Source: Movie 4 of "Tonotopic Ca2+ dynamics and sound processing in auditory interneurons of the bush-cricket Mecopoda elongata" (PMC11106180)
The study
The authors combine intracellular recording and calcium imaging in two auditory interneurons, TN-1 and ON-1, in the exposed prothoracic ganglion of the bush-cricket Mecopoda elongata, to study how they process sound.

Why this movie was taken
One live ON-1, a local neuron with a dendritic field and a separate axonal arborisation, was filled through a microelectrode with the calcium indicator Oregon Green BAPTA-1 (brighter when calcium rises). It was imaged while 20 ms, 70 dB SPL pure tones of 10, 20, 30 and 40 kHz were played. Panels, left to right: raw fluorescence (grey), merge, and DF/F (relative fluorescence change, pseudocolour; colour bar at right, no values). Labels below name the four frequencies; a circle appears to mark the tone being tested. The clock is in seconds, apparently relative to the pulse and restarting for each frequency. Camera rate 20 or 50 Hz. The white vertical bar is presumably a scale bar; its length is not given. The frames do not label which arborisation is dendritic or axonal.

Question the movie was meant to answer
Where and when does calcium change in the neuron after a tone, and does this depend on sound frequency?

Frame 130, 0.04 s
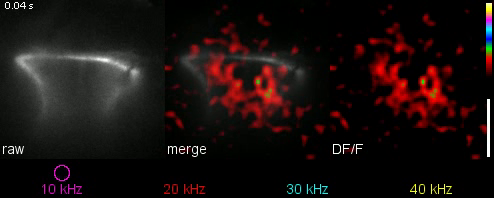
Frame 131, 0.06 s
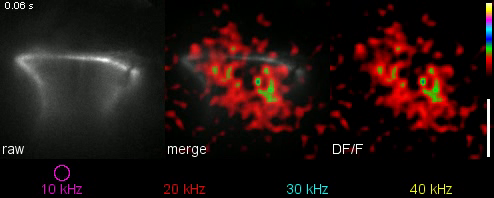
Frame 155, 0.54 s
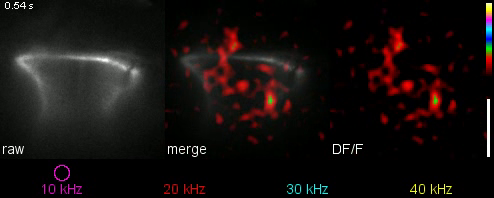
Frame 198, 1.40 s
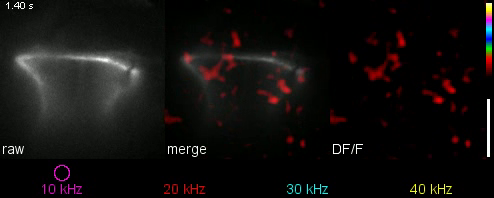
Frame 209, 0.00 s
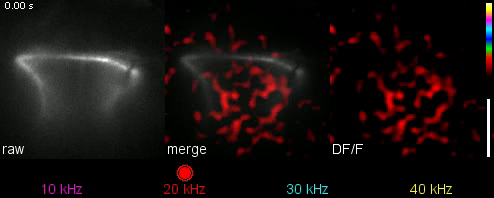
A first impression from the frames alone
The frequency-dependent shift in calcium position looks larger in the opposite arborisation than on the swelling side, which may identify it as the tonotopic dendritic side. Seen: at 10 kHz (frames 131-132) the strongest opposite-side sites lie close to the connecting process. At 20, 30 and 40 kHz the strongest sites there extend much farther from it (frames 220, 230, 299, 377). The swelling-side hotspots move in the same direction but clearly less. The weaker 10 kHz response may not explain this. At 20 kHz the weak early rise (frame 210) and late decay (frames 240, 250) already or still occupy the far zone, at display levels comparable with 10 kHz. Established: bush-cricket afferents are ordered by frequency, and spikes should load axon terminals in much the same pattern for any tone. Inference: the side that shifts more is a candidate for the dendritic field, and the lesser shift on the other side could reflect the common spike signal. Alternatives are weak spike invasion that stays proximal, different baseline noise in each trial, or a small focus change. The notes record a modest shift but not this difference between sides or the amplitude-matched comparison.

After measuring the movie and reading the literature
Pitch shifts calcium in dendrites, barely in axon
In the one bush-cricket hearing neuron filmed here, changing the pitch of a tone moved the calcium signal along the input side but much less along the output side, which is one of the source paper's own main results.

First, the limits: this is one neuron, with one averaged run per tone. The tests that would settle mechanism (spikes evoked by injected current, matched sound levels, randomised repeats) cannot be run on a movie.

The ON-1 neuron of the bush-cricket receives sound input on one side of the ganglion and sends output to the other. Its input fibres are laid out by pitch, low in front and high behind. If calcium rises where they contact the neuron, the signal should move backwards along the input side as pitch rises. On the output side calcium should follow spikes, which carry no such map. The first reader, without knowing which side was which, saw one side shift more and proposed that it was dendritic.

The pixels agree, for 3 of 3 tone comparisons in this neuron. The calcium centroid on the side without the swelling lies at row 71 for 10 kHz, 86 for 20 and 30 kHz, and 91 for 40 kHz; on the swelling side it goes from 91 to 94-96. The weaker 10 kHz response does not explain this, since the shift survives two ways of matching amplitude. The neuron's image did not move, and the shift falls away sharply at the midline.

Some measurements weaken the contrast. With only the brightest pixels behind the connecting process, the sides tie at 30 kHz, and with one midline choice the right side is slightly ahead. Part of the left shift is a falling share of an anterior patch. The axon side also shifts a little, with inconsistent sign between strips. The contrast cannot be repeated in other movies (0 of 3 show ON-1 with tones), though the method finds the expected dendritic shift in TN-1.

The paper settles identity. Figure 5 labels the left side dendrite and the swelling side axon, and plots mid-point against frequency for each: 4.0 um per kHz in the dendrite, a non-significant 0.75 in the axon. The legend gives four animals; I see three axon traces, and only one animal was tested above 20 kHz. The abstract, Results and Discussion state the contrast and explain it by tonotopic input against spike-driven axonal calcium. Cooling the ipsilateral afferents abolished calcium on both sides. Figures 6 and 7 add spike counts but no positions.

So observation and inference were right, but this is the paper's headline result. My addition is an amplitude-matched check in one animal. How calcium enters the dendrites is inferred, not shown.

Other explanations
1. Weak spike invasion staying near the process at 10 kHz. Against: amplitude-matched 20/30/40 kHz maps stay 16-25 px further back on the left. ON-1 spike counts are similar for these tones (Fig. 7c; 1.4 at 10 and 2.0 at 20 kHz). The direct test, current-evoked spikes, cannot be run. About 5%.
2. Display threshold or baseline noise differing between trials. Against: re-thresholding, stable centroids, and the paper's own plots from several animals. For: one averaged run per tone and the 30 kHz tie. About 3%.
3. Focus change or drift. Against: shift 0.1 px or less, correlation 0.993 or more. About 1%.
4. A weak frequency shift on the axon side too. Not excluded: +2.6 to +4.3 px by whole-side centroid, up to about 9 by half maximum. Light scattered from the left should be largest beside the midline, but strip 75-90 shifts only +0.5 and +0.1 px at 20 and 30 kHz, so scatter is poorly supported; at 40 kHz that strip shifts +7.5, where scatter stays possible. This would modify the explanation, not replace it.

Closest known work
PMC11106180 (source, opened): same neuron type, apparently this recording, same side-by-side comparison and same explanation, plotted over several animals. What is left as new is only my amplitude-matched and strip-wise check in one animal, which supports their claim.
PMC6171068 (opened at keyword passages): topographic dendritic calcium map of antennal touch in a cricket brain neuron, mid-point slope 4.8 um/mm; different modality and no dendrite-axon comparison in the passages read.
PMC9822282 (opened at keyword passages): review; ON1 branches on the soma side show graded potentials with spikes, on the other side mainly spikes; no calcium map in the passages read.
PMC2876097 (not opened; search opening only): local direction-selective responses in fly dendrites.
Baden and Hedwig 2007 and Presern et al. 2015 are known here only as cited by the source: uniform axonal calcium in the field-cricket ON-1, and local calcium in auditory neurons.

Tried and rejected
Weak response or display floor as the cause: rejected by two amplitude matches. Drift: rejected. Light scatter as the source of the right-side shift: poorly supported at 20 and 30 kHz, possible at 40 kHz. Midline choice (74, 80, 86): left is larger in every measure except posterior half-maximum at 30 kHz, where it is +11.3/+8.4, +9.4/+9.4 and +8.8/+9.6 (left/right).
Not run or not possible: current-evoked spikes, matched sound levels, trial-level statistics. Pixels were not converted to micrometres: by eye the 100 um bar in Fig. 5b and the axis in Fig. 5e imply different neuron widths, which I did not measure. The first TN-1 decoding was never reached because the script crashed; it was redone in a check.

